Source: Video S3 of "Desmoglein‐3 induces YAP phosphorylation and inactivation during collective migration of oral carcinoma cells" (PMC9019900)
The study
The authors compare human oral keratinocyte lines (normal, dysplastic and carcinoma) and use siRNA knockdown and overexpression to ask what the transcription cofactor YAP and the junction protein desmoglein-3 do in the migration of oral squamous carcinoma cells.

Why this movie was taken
It is a control for the YAP knockdown movies. H413 cells, a carcinoma line from human buccal mucosa, were transfected with scrambled control siRNA and seeded sparsely. Two days later they were treated with mitomycin C (3 µg/ml, 3 h), used to rule out effects of cell proliferation, and then filmed. Single panel, transmitted light, no fluorescent marker. One frame every 10 min for 24 h (147 frames, played at 10 per second); the methods section instead gives 20 min intervals for time-lapse generally. The methods state a 10× objective; no scale bar or clock is shown. The identification rests on the file's caption, as the frames carry no label.

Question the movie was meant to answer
How do individual control H413 cells move when sparsely seeded, as a baseline for comparison with YAP siRNA-treated cells?

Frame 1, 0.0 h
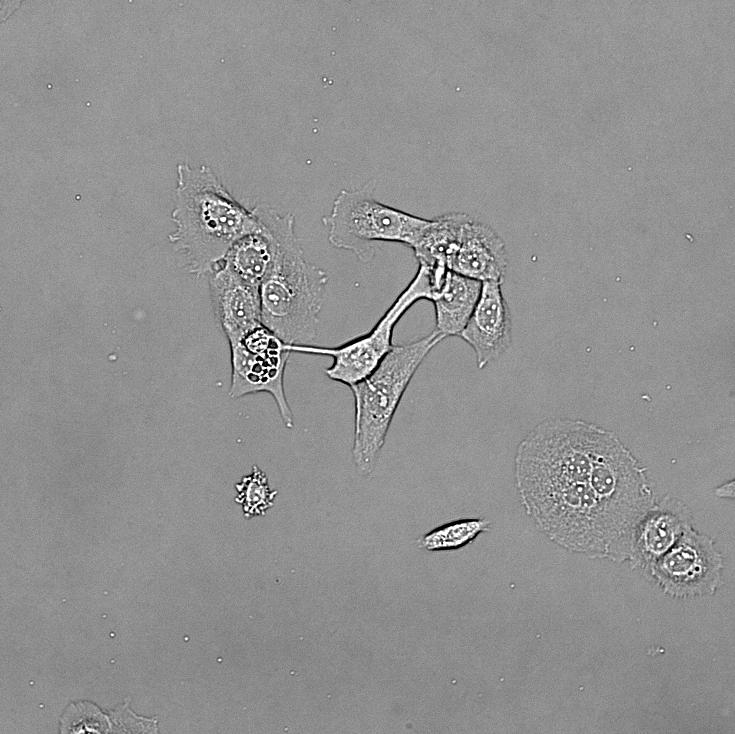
H413 cells are carcinoma keratinocytes, epithelial cells that crawl yet still hold on to one another. In crawling cells generally, Rac- and Arp2/3-driven actin assembly pushes out a lamellipodium, integrin adhesions grip the substrate, and Rho-driven myosin contraction pulls the rear forward. Cadherin junctions and desmosomes, which contain desmoglein-3, can couple neighbours and restrain them. YAP, with TEAD factors, supports transcription of adhesion and cytoskeletal genes. Scrambled siRNA should leave YAP in place, and mitomycin C crosslinks DNA to block division, so this movie sets the baseline for motility with little proliferation.

Few of the cells are truly solitary. Most sit in two loose groups, joined by a stretched cell whose thin, straight process reaches a heavily vacuolated neighbour; the process is probably under tension, and could be a retraction fibre or the remnant of an earlier contact. Several cells are already polarised: one extends a broad, ruffled lamella away from its group, while others taper into tails. A very large, flat cell with several nuclei suggests failed cytokinesis or fusion, and lies against a pair of smaller cells. A spiky, shrunken cell is probably dying, and a compact spindle cell is poorly spread. One frame cannot show who is migrating, or whether contacts will hold.

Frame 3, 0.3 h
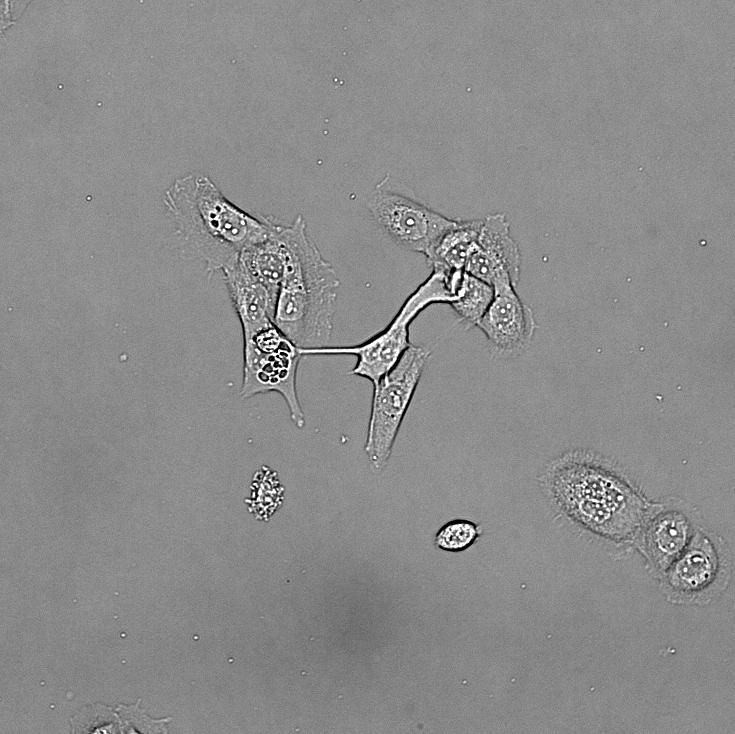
Contraction outpaces protrusion in several cells at once, within 20 minutes. The multinucleate cell draws its broad margin in to an oval, crowding its nuclei together and leaving fine retraction fibres where adhesions probably still hold. The lamella that pointed away from its group also collapses to a narrow tip, so that cell's polarity was not yet persistent. The spindle cell shortens and rounds.

Retraction this quick suggests Rho-driven myosin contraction and adhesion release rather than a change in gene expression. Its near-synchrony in separate cells could reflect handling or temperature change as filming began, though this is a guess.

Contacts differ in strength. The tapered cell lets go of the right-hand group, its arm thinning to a faint strand by 10 minutes, while the straight process to the vacuolated cell holds and lengthens slightly, supporting tension. Protrusion continues elsewhere: a cell in that group replaces its tail with a broad lamella. The common shift of all cells and debris is stage drift, not migration.

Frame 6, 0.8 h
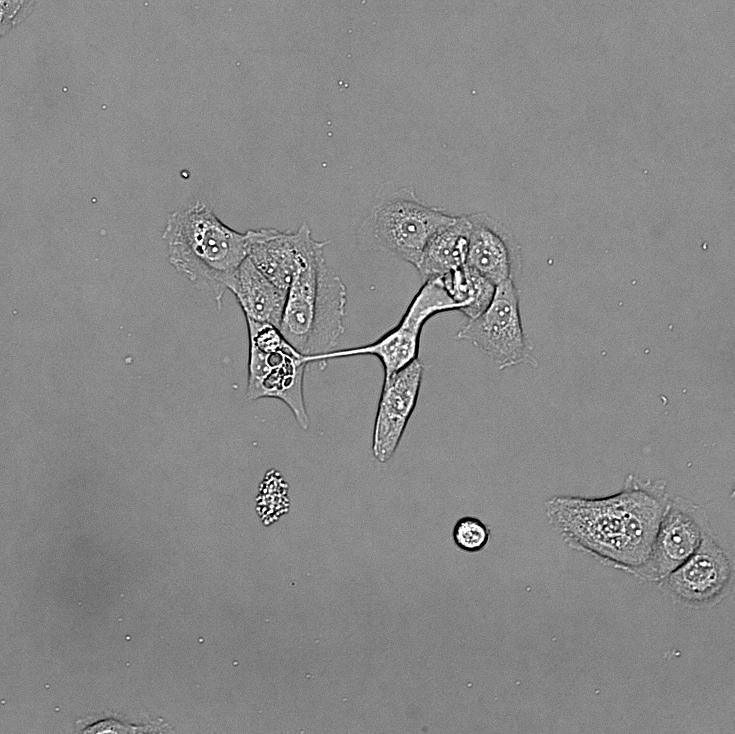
Protrusion returns, but in new directions, so the retraction seen earlier was a pause in a cycle rather than lasting collapse. The multinucleate cell rebuilds ruffled lamella along one flank, becomes wedge-shaped, and shifts its nuclei toward the smaller pair, broadening that contact. This fits renewed Rac-driven actin assembly. In the right-hand group, the lowest cell fans out away from its neighbours, while the uppermost regains a broad margin.

The stretched cell loses its short side spikes and its body moves toward the right-hand group. Its process to the vacuolated cell lengthens and thins yet holds, further supporting tension. The cell beneath narrows and draws in its tail without leaving the contact.

The spindle cell is fully round by 0.7 h. Mitotic entry is possible, since cells already past S phase may escape mitomycin C, but detachment or early death would look the same. The presumed dying cell's "spikes" are better read as blebs, still changing.

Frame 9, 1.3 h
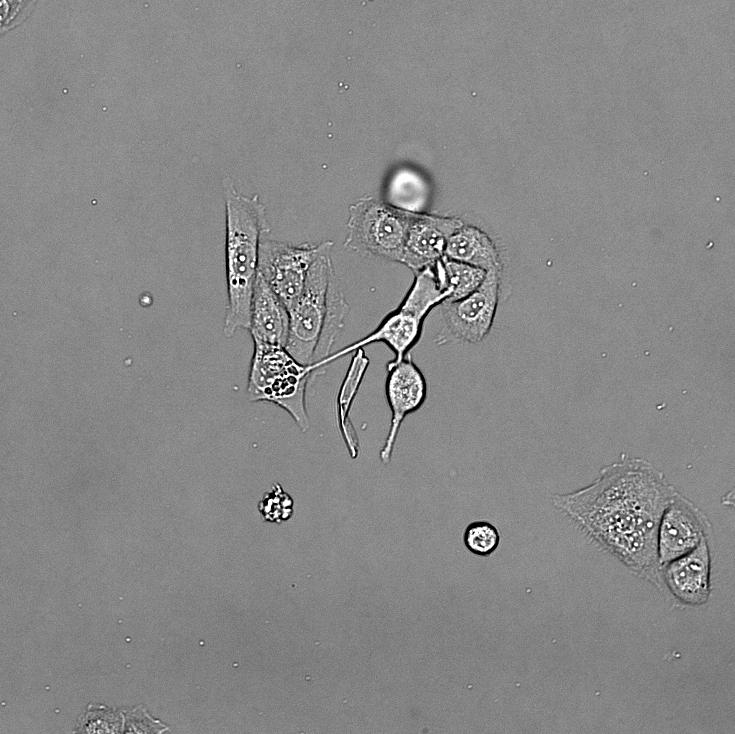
The right-hand group now moves as a unit toward the other group. Its nuclei shift together while the uppermost cell holds a ruffled lamella in front, and the lowest cell gives up its outward fan and curves along the rear. Intact junctions probably transmit traction between these cells, so much of this baseline motion is collective.

The outermost left-hand cell repolarises within 30 minutes. It withdraws its outward lamella, narrows by 1.2 h and aligns beside its neighbours, protruding at both ends without a single clear front.

The stretched cell's body is drawn toward the advancing group. Its process pivots yet stays straight and attached, strengthening the case for tension. The cell beneath contracts into a rounded body, leaving a thin tail anchored at its tip and only a narrow neck to its partner.

The multinucleate cell spreads further, and the smaller pair now lies within its curved flank. The blebbed cell condenses into a compact cluster, supporting apoptosis, while the spindle cell stays round with no visible division. The bent rod and blurred sphere drifted in and are not cell protrusions.

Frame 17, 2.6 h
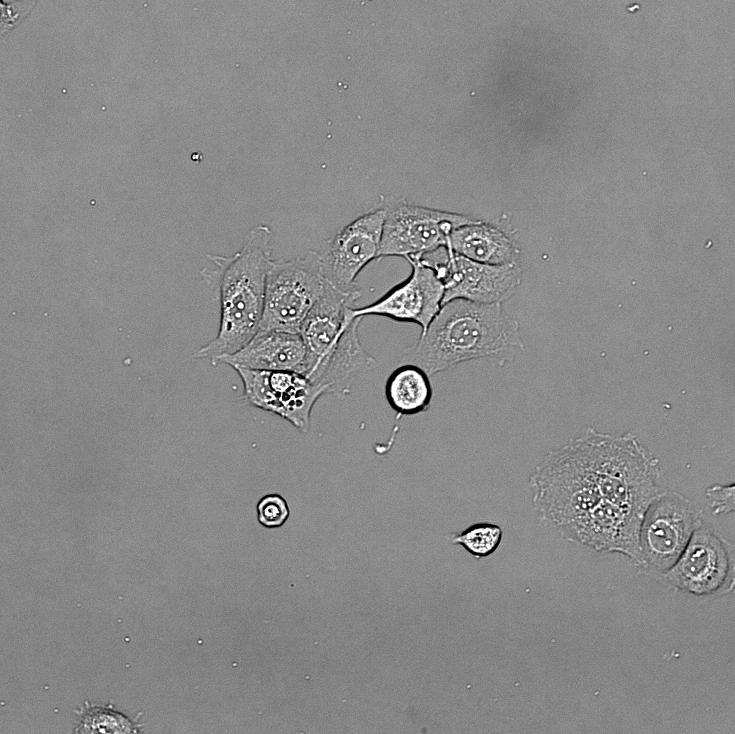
The two groups meet. The upper cell of the right-hand group and ruffled lamellae from the left-hand group close the gap, touching by about 2.5 h. The process now kinks where left-hand cells reach it, suggesting that they grip it and share its load, while the stretched cell's body shortens into a triangle. The right-hand group is no longer a strict unit: its lowest cell fans outward and opens a gap, holding only narrow contacts. The outermost left-hand cell swings sideways, then back, so its polarity remains unstable.

The tailed cell beneath breaks its neck by 1.8 h and rounds fully, leaving a beaded retraction fibre. A bar-like centre hints at a metaphase plate, so mitotic rounding despite mitomycin C is likely, though division is not yet seen.

The former spindle cell extends a short tip without dividing, arguing against mitosis or early death. The blebbed cell becomes smooth and round, so apoptosis is less certain. The multinucleate cell loses its wedge and ruffles around most of its edge, without one clear front, while its paired neighbours slide into line beside it.

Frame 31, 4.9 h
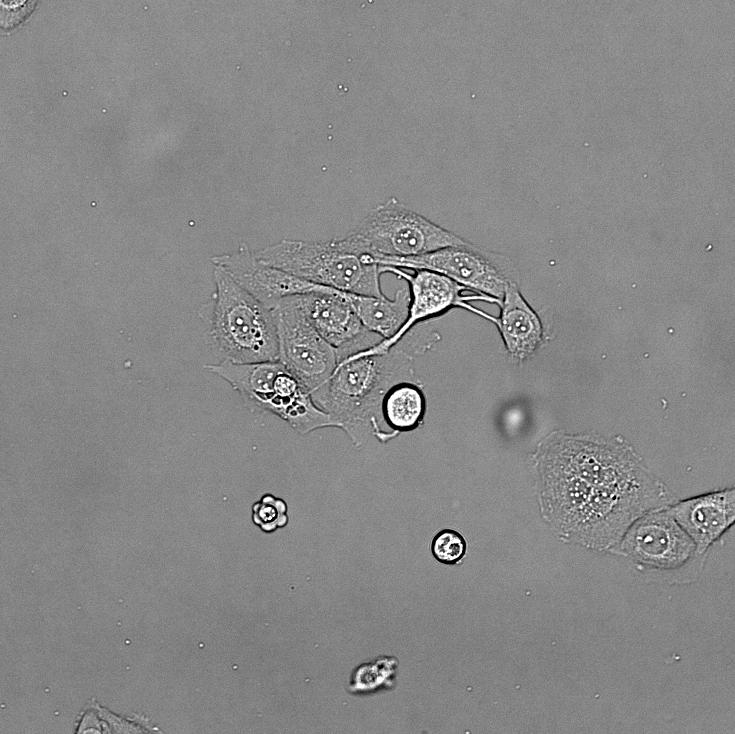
The two groups have fused into one sheet, partly by cells intercalating rather than only touching edges. The leading cell of the right-hand group turns down into the left-hand group and elongates among its members by 4.1 h, while the cell behind it follows and extends over their upper edge. Contacts must be remodelled fast enough for neighbours to slide past one another.

The stretched cell's process loses most of its hold on the vacuolated cell. By 3.1 h its thick part has drawn back to a blunt tip, and only a faint, sometimes unresolved strand still runs on to that neighbour. The tip now lies over a left-hand cell that has passed beneath it and fanned into the open space, so the process is largely free of the substrate there. The lowest right-hand cell lags, and the strands joining it to the stretched cell pull out straight, probably under tension.

The rounded cell shows a clear bar at 3.0–3.5 h, strengthening the case for metaphase. The bar is gone by 3.6 h without visible cleavage; mitotic delay or a rotated plate could explain this.

The smooth cell puts out a blunt bleb by 3.9 h and a ring of blebs by 4.6 h, so its smooth phase did not count against apoptosis. The former spindle cell elongates briefly, then rounds without spreading.

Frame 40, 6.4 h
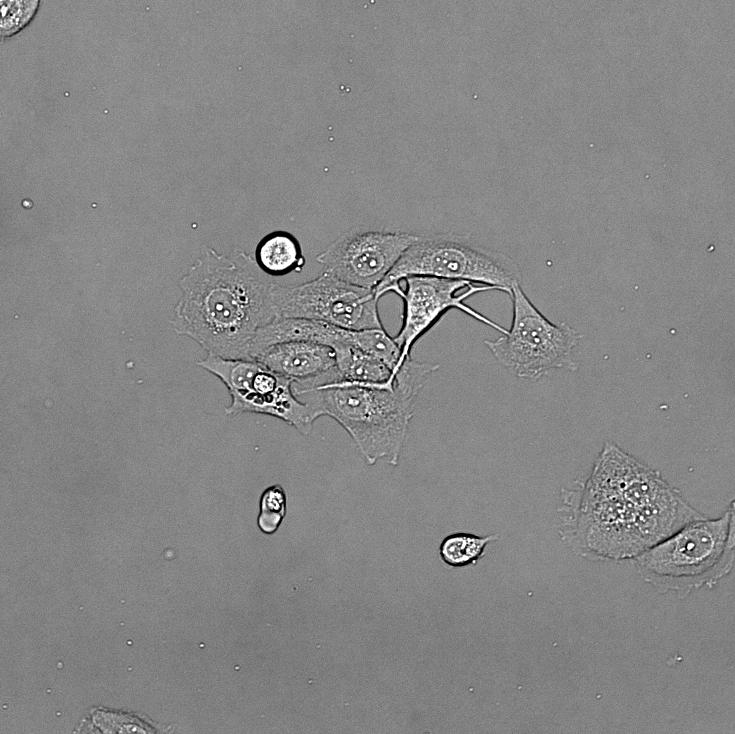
The mitotic-looking cell has lost its anchorage. It drifts from the sheet's lower edge as its retraction fibre shrinks to a bead, sits over a flat cell's lamella by 5.9 h, then disappears from there. A round cell of matching size lies across the sheet at 6.4 h, probably the same cell. That jump is too fast for crawling, so it was carried passively, and no cleavage is visible.

The fused sheet keeps rearranging while its edge cells spread outward. The granular inner cell slides under its neighbour toward the stretched cell's process, which sharpens to a near right-angle bend there; cell grip or pressure probably holds the bend. The outermost left-hand cell and the lower cell broaden their lamellae in different directions. The lagging right-hand cell fans away but stays tethered by long, straight strands, so protrusion works against the contacts.

The blebbing cell's blebs merge into one or two large ones, supporting death. The former spindle cell re-extends a tip, and the multinucleate cell turns angular without going far.

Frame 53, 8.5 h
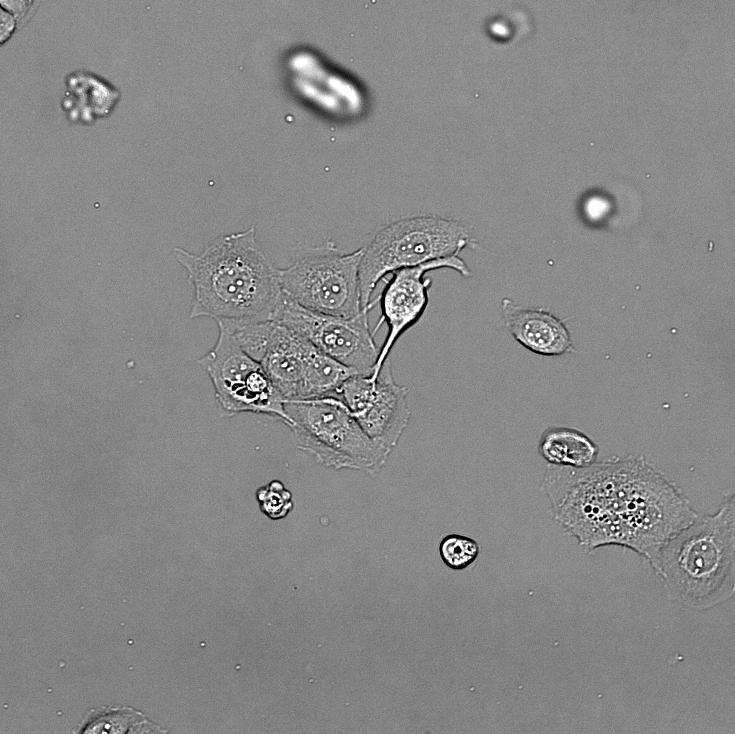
The lagging right-hand cell breaks free, its protrusion finally outlasting its contacts. Its links to the uppermost cell and to the stretched cell both go at 7.1–7.2 h, yet it does not migrate away. It rounds within minutes of release, fans briefly again, contracts to an oval by 8.2 h and ends as a short spindle, so release from neighbours alone does not give persistent polarity.

Losing that side load, the stretched cell gathers its arms into one axis. Its body thickens while the tail stays straight, and it spreads a small foot beside the uppermost cell, probably a new anchorage. The granular inner cell slides outward beneath the process and spreads lamella beyond it. The segment toward the vacuolated cell now curves and its thick part stops at or short of that cell's edge, so little tension is probably carried there.

The sheet compacts as an upper cell wedges inward. The mitotic-looking cell is gone by 7.4 h without visible cleavage, presumably swept off; its fate is unknown. The blebbing cell forms a rosette of blebs, consistent with apoptosis. The multinucleate cell elongates, then broadens, with more conspicuous vacuoles, perhaps from stress.

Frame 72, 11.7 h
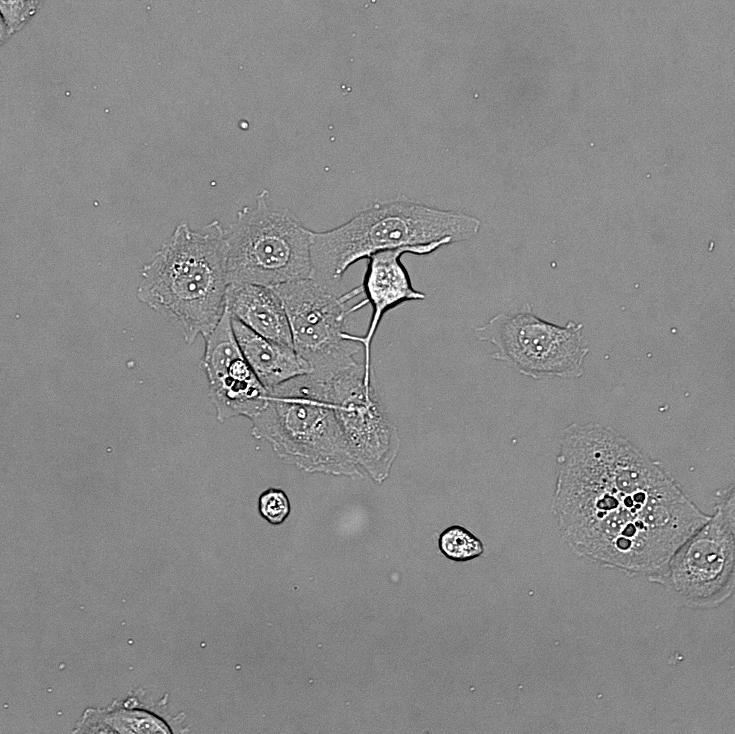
The sheet now spreads outward while holding together. The outermost left-hand cell keeps a ruffled lamella on its free side, and the neighbouring upper cell advances too. Inner cells shift in behind it rather than leaving a gap, probably coupled through junctions that still allow sliding. The uppermost cell stretches but broadens its contact with this edge.

As an inner cell withdraws from the stretched cell's tail, a side strand appears by 9.5 h and the tail kinks where it joins. The strand is probably a contact pulled out under load. The segment toward the vacuolated cell reaches that cell again by 8.7–9.2 h and straightens, so the earlier weakening of this link was temporary.

The released cell spreads, narrows and spreads again with little net travel, supporting unstable polarity. The multinucleate cell's many vacuoles give way to fewer, larger ones, the largest more than doubling in area, suggesting fusion or swelling; its broad attachment argues against imminent detachment. The blebbing cell loses its rosette by 9.0 h and stays compact, consistent with late apoptosis but not proof.

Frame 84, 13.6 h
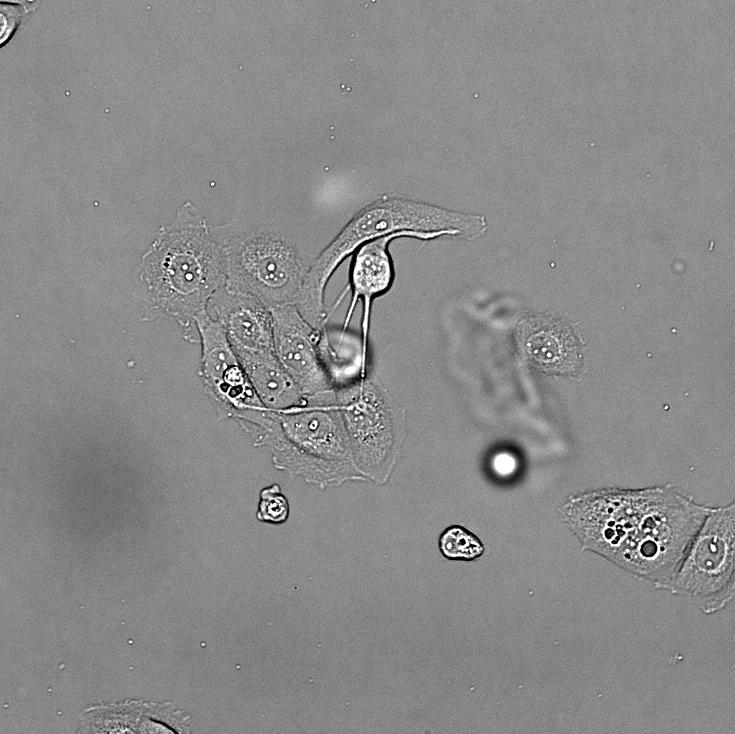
The stretched cell's side anchorage fails, and its load passes to the remaining attachments. By 12.0 h the kinked strand has let go, leaving a stub that soon shrinks into the tail as the tail straightens. This recoil supports the earlier reading of a contact pulled out under tension. The cell also retracts its outer spike and rounds its body beneath the uppermost cell, while its strands to the inner cell lengthen; a blurred floating body hides some ends.

The uppermost cell narrows into an arch and gives up its broad contact with the sheet's upper cell, probably through contraction, while keeping a tapered arm toward the inner cells. The inner cells flatten against one another, closing much of the gap along their borders.

The released cell repeatedly contracts and spreads with little net travel. The multinucleate cell withdraws its free upper margin and forms a long, straight border with its neighbour, as one vacuole enlarges. Renewed blebbing in the compact cell leaves late apoptosis unproven.

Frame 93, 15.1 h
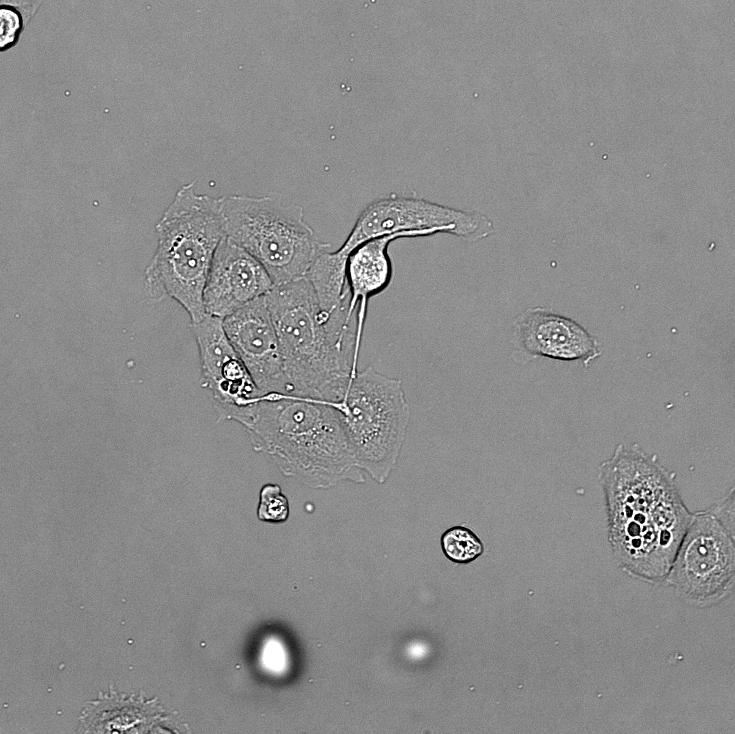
The inner cells of the sheet now move up into its spreading side, so the sheet shifts by neighbour exchange as well as edge protrusion. One inner cell wedges between the outermost left-hand and upper cells and becomes polygonal with tight borders, and the next follows into its place, while the vacuolated cell stays put. The upper cell fans toward the uppermost cell, whose tapered arm broadens into a thin lamella to meet it and the inner cell beneath, closing the gap opened earlier; the renewed contact probably needs only lamella overlap at first, before junctions mature.

The stretched cell stays rounded, with no visible metaphase plate. Its side strands shorten, one ending in a free-looking tip, leaving the long tail as its clearest link to the sheet. A swelling on the process creeps toward the vacuolated cell; it was there before the side strand failed, so it did not come from that stub.

The multinucleate cell withdraws its pointed end after 14.1 h and re-elongates about a quarter turn away, reducing its long border to a narrower contact. Its vacuoles are now several of medium size, so steady growth of one dominant vacuole does not hold over this interval. The released cell again contracts and re-extends almost in place.

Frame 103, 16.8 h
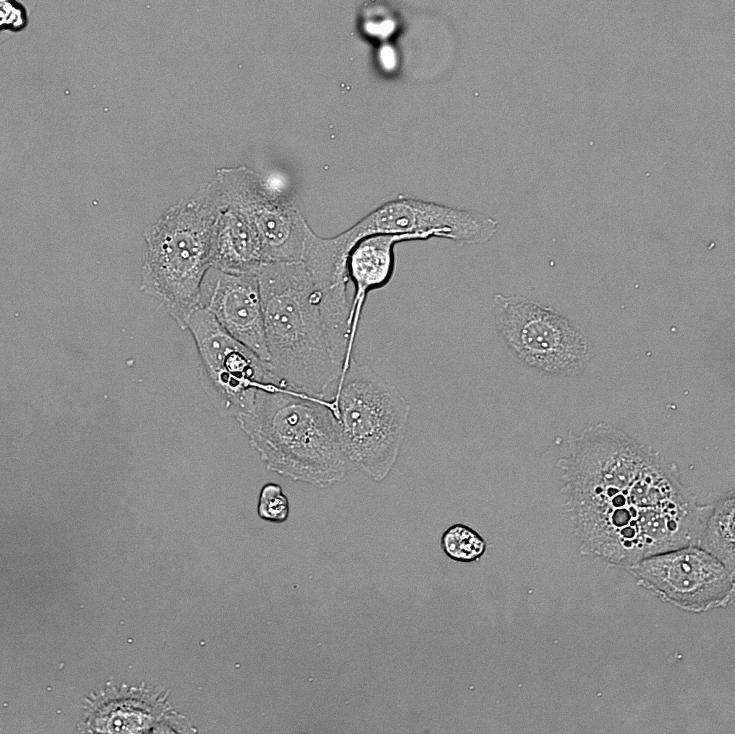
The sheet keeps advancing toward its upper free side, with inner cells moving up behind the spreading edge. The wedged inner cell pushes up until its nucleus lies beside the upper cell's and loses its tight polygonal outline, so that packing was a passing stage of the exchange. A broad lamella spreads above the two nuclei, though which cell owns it is unclear. The next inner cells follow and flatten. Between the upper and uppermost cells the free edge is now a smooth concave arc, probably held under tension, perhaps by actomyosin along the margin.

The stretched cell stays rounded, its side strands now gathered against its tail. The process remains sharply bent, while its attachment at the vacuolated cell shifts upward and its swelling shrinks, perhaps by dispersal.

The multinucleate cell respreads with a spiky margin, uncovering several nuclei. Its largest vacuole roughly doubles in area amid many small ones, so vacuole growth has resumed without stopping it spreading. Its neighbour elongates beneath it. The released cell flattens and shifts slightly toward the sheet, still without a persistent front.

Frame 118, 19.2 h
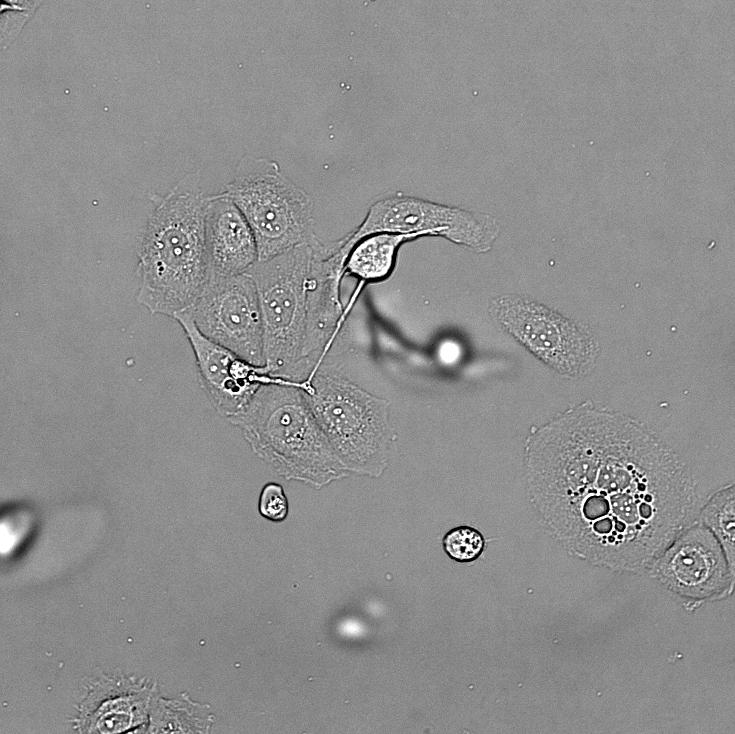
The sheet's leading edge sorts into distinct cells. The upper cell fans outward and carries the broad lamella, settling who owned it, while the inner cell beside it contracts by 18.7 h into a compact, sharply bordered lens, probably squeezed between its neighbours. The lens does not last: by 19.1 h it has widened to an oval more than half as large again. The smooth arc toward the uppermost cell becomes a notch by 19.2 h as the upper cell's edge draws away. The link there is now a thin lamella without a nucleus, lying against the inner cell and probably the uppermost cell's own rear, so the sheet stays connected by exchanging contacts.

The process's bend shifts toward the vacuolated cell along with the two lower cells, which tighten their mutual border. That segment shortens and thickens while the long tail keeps nearly its full length and swings, supporting the idea that cells grip the bend. By 19.2 h the stretched cell turns from round to teardrop-shaped and extends a side arm along the sheet, which argues that its long rounding was not mitotic.

The multinucleate cell spreads into a broad disc with a smooth lamella around several nuclei, and its largest vacuoles go on enlarging. The released cell elongates almost in place.

